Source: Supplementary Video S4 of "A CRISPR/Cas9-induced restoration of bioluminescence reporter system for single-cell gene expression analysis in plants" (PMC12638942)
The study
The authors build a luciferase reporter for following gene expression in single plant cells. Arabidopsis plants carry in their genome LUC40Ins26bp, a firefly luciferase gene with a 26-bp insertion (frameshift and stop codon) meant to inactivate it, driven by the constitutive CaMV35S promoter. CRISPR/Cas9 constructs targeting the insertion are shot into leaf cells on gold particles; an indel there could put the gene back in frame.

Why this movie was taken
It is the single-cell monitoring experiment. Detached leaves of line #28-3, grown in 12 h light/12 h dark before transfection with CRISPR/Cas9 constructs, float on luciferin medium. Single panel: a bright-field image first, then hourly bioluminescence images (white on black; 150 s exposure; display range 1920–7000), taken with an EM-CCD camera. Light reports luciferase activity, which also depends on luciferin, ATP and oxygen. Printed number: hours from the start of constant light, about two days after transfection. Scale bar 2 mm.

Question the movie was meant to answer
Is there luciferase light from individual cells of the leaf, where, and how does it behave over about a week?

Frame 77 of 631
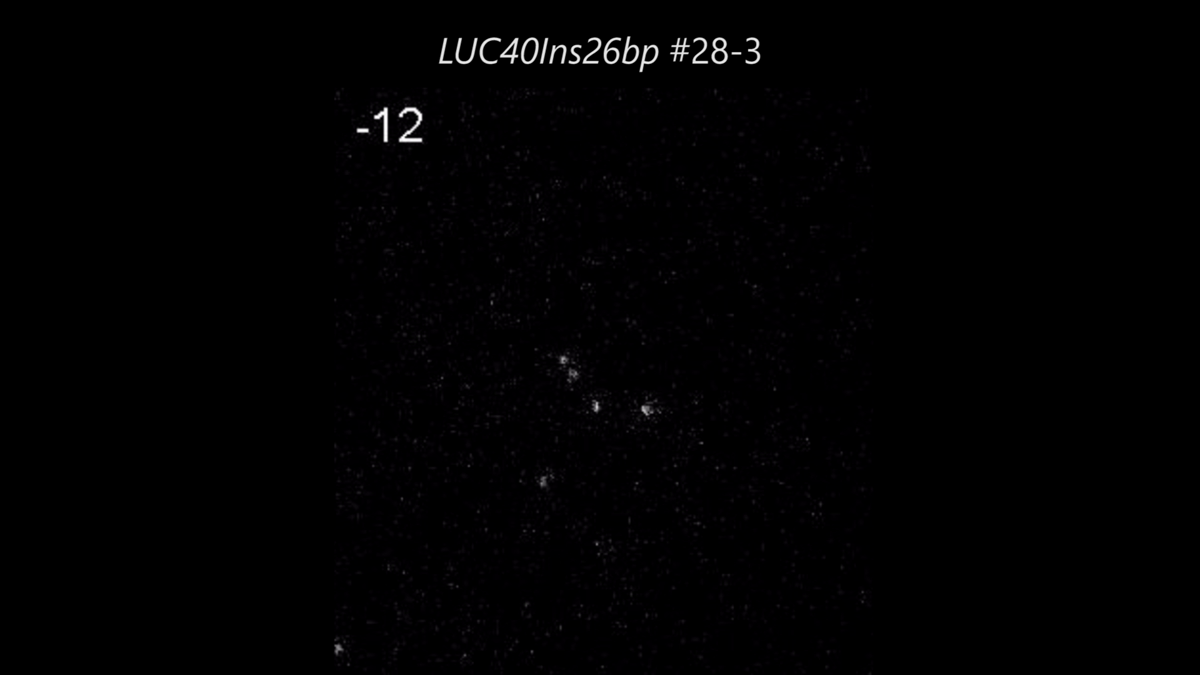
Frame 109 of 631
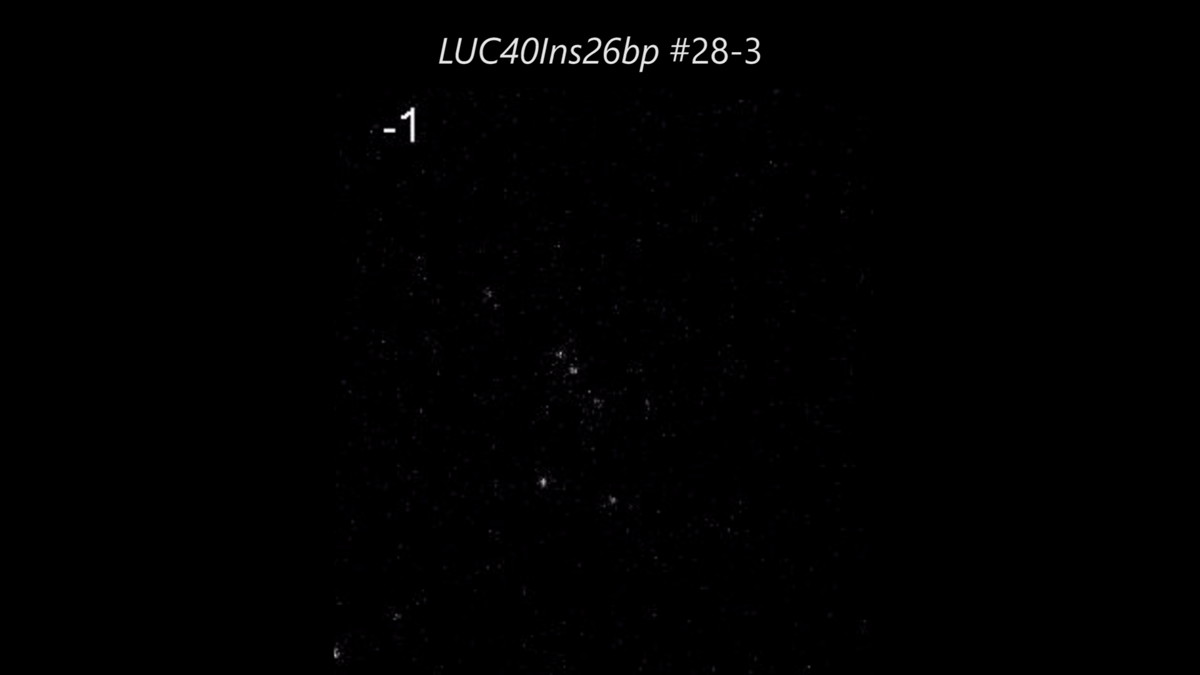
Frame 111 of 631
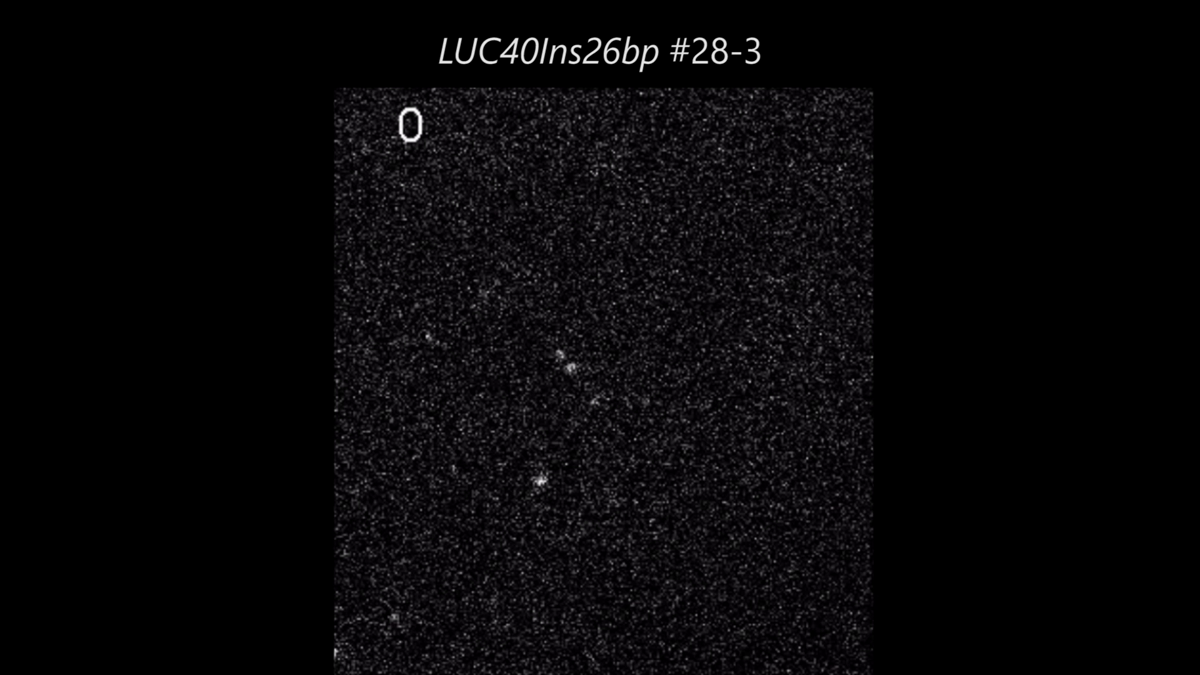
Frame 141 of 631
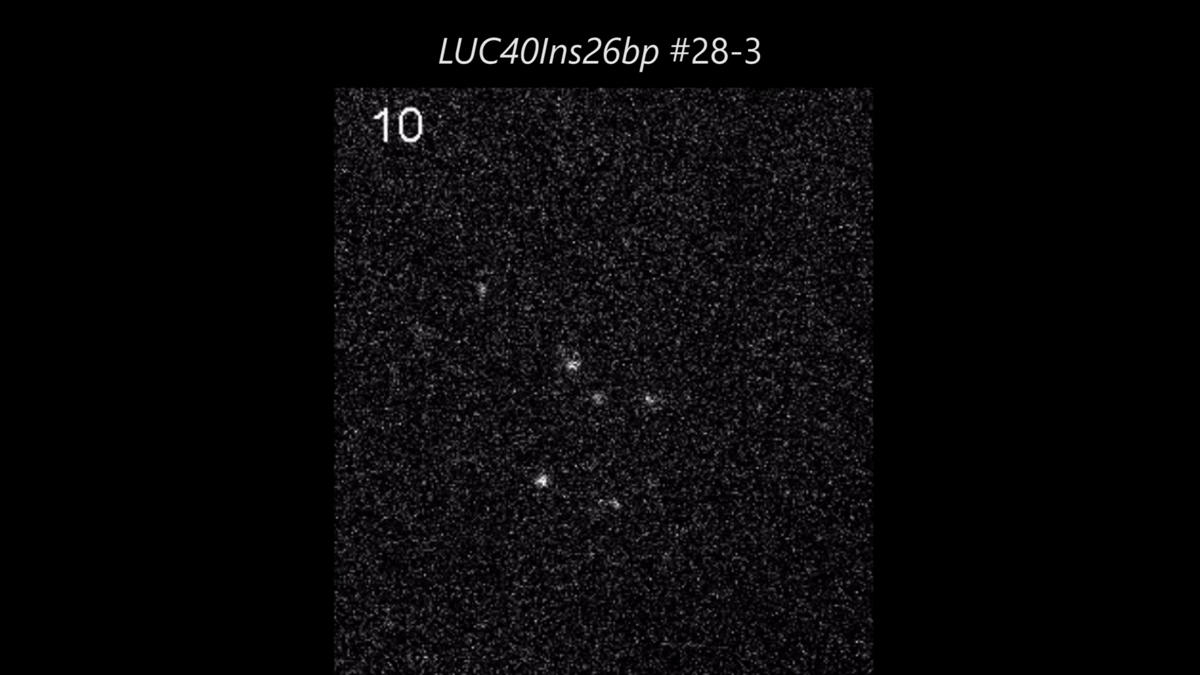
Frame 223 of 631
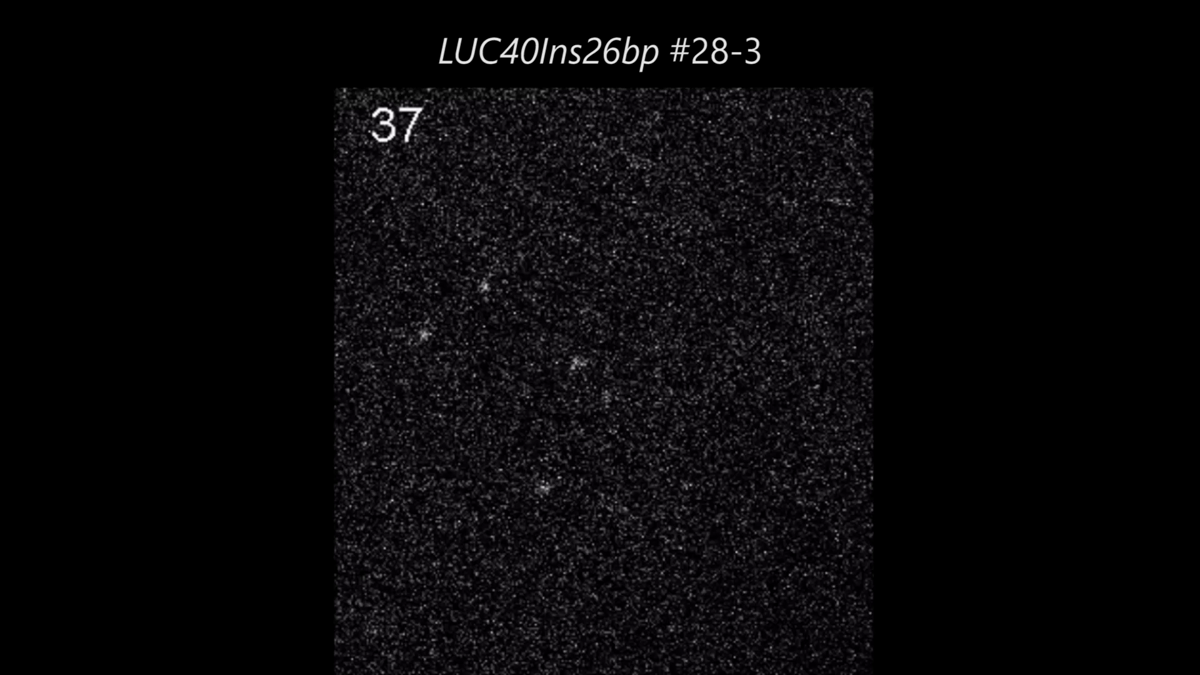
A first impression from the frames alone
Rank reversal: a late starter becomes the dominant emitter while the early bright cells lose ground. At -12 h the light comes from the central cells and the lone lower cell, and nothing is seen at the place of the farthest lower cell. That cell first becomes steady at about -6 h, is intermittent at 17-47 h, strong at 53-60 h, and the brightest cell from about 123 h to 173 h. The lone lower cell, among the brightest at 0-11 h, is barely detectable in most images after about 100 h. The gain of one cell therefore continues over days, beyond a simple on/off switch. Inference: possible causes are repair of a second copy of the reporter in the same cell, endoreduplication, slow build-up of enzyme, or recovery from particle wounding in some cells and decline or silencing in others. A second repair predicts a step up to a lasting higher level; build-up predicts a smooth curve. The wobble seen here does not decide between them.

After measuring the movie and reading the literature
A late-starting cell ends up outshining its neighbours
In one detached Arabidopsis leaf, one of seven tracked cells with a repaired luciferase gene started late, brightened about fourfold over a week and ended as the brightest, while two of the seven clearly dimmed; why is not known.

Tests that would settle the cause (sequencing the reporter, nuclear DNA content, a second reporter) cannot be run on a movie, and the one that could, steps against a smooth rise, came out undecided: a smooth rise with matched noise mimics the fitted steps in 12% of simulations.

Each glowing spot is thought to be one leaf cell in which Cas9 cutting put a broken luciferase gene back in frame. The first reader saw a late cell become the brightest while early bright cells faded. I summed each cell's light while following it as the leaf expanded; the traces match the paper's curves up to 120 h by eye.

The main observation holds for 1 of 7 cells. Spot 7 is low for two days, more than doubles near 50 h, falls back, and rises again from about 123 h. Between the first and last 48 h it gains 4.3-fold, and after 120 h it is the brightest in every smoothed hour. The counterpart is narrower than stated: only spots 3 and 6, 2 of 7, clearly dim, and spot 6 halves without nearly vanishing. The seven-cell mean is roughly flat, but without spot 7 it drops 27%.

Focus, clipping and background do not explain it: total light rises, spot size is stable and background is flat. The other cells' wobble, in a simple six-cell model, does not reach it either. The spot's position shows no jump that a bright neighbour should cause. One measurement counts against a biological reading: spot 7 departs increasingly from the motion of the other cells as it gains most, so local leaf tilt cannot be wholly excluded.

The cause is untested. My guess is a slow cell-specific change in expression or physiology; endoreduplication, tilt, a second repair and an overlying second cell remain open.

Elsewhere, no fourfold rise was found in two measured movies. Milder rank changes occur in both: in line #38-2, 2 of 5 early spots at least double and 2 of 5 fall at least threefold; in the saturated close-up of #28-3, 1 of 16 peaks rises late by 2.4-fold.

Fig. 6c already plots spot 7 overtaking and spot 6 falling, up to 120 h, and Fig. S7 plots a similar crossing. The text speaks of asynchronous fluctuation, possibly stochastic or physiological. Fluctuating 35S output in single Arabidopsis leaf cells was known over hours (PMC5730595). What is left is the unplotted last 53 h, in which one cell in one leaf becomes a sustained outlier: real, of a known kind, modest interest.

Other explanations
(a) Endoreduplication of a nucleus with one repaired copy (about 15%). For: fitted levels near 1:2.4:4.3; leaf still expanding (spots 2-5 distance 232 to 276 px). Against: most expansion is before about 72 h but the largest gain follows 120 h; dips; steps not significant; DNA content unmeasured.
(b) Repair of a second copy (about 8%). Homozygous single-locus line, so at least two target copies. For: two further spots switch on at about 46 and 65 h here. Against: paper estimates 94% of restored cells have one restored copy and most restoration within 24 h; dips. Sequencing unavailable.
(c) A second lit cell in the same spot (about 8%). Extra displacement about 1 px at 50 h, under 1 px at 124 h at 13 um/px; an equally bright neighbour 50-100 um off should shift it 2-4 px. Directly overlying cells are not excluded.
(d) Enzyme build-up after one repair (about 5%): should plateau in a day or two; instead about 48 h flat, then rises.
(e) Optical, tilt or unshading (about 14%, raised on recheck). Against me: spot 7 lies near the leaf base, moves about 40 px, and departs from the affine motion of the other six by up to 10 px, growing after 114 h, when the largest gain comes. So local tilt or curl coincides in time with the second rise. Against this rival: spot shape stays constant, and x4 from tilt in one cell is large; bright-field exists only at the start, so it cannot be tested further.

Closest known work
Nearest opened: PMC12638942 (source): same cell to 120 h and asynchronous fluctuations. Left as new: only the following 53 h, in which 1 of 7 cells becomes a sustained outlier.
PMC5730595 (opened, passages): p35S and pUBQ10 reporter output fluctuates between individual Arabidopsis leaf cells, mostly extrinsic noise; 3-6 h by fluorescence, not a week and not one repaired locus.
PMC12235419 (opened, passages): 35S-driven luciferase light in duckweed varies through luminescence efficiency, supporting a non-transcriptional cause; circadian, not a days-long rise.
PMC5605191 (opened, but the word search returned no passage, so not used as evidence beyond its abstract). PMC4852493, PMC4053344, PMC9934431: abstracts only (ploidy and cell size; Cas9 restoration of reporters). No search hit described a week-long rise of this kind; the search covers titles and abstracts of open papers only.

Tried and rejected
- Peak-only brightness, focus, clipping, background drift: rejected.
- Steps as evidence of copy number: rejected; the same fit finds steps, including down-steps, in all cells, and smooth correlated noise gives an equal BIC gain in 12% of runs.
- Adjacent new cell: no centroid jump of expected size.
- Ordinary wobble: null does not reach x4.3.
- General decline of early bright cells: firm for only 2 of 7.
- 'Mean constant, hence no leaf-wide change': weakened; without spot 7 the mean falls 27%.
- Repeat of a fourfold rise elsewhere: not found in 2 measured movies.
- Dark-period pixels (-12 to -1 h) have a clipped background, so the paper's plot was used there.

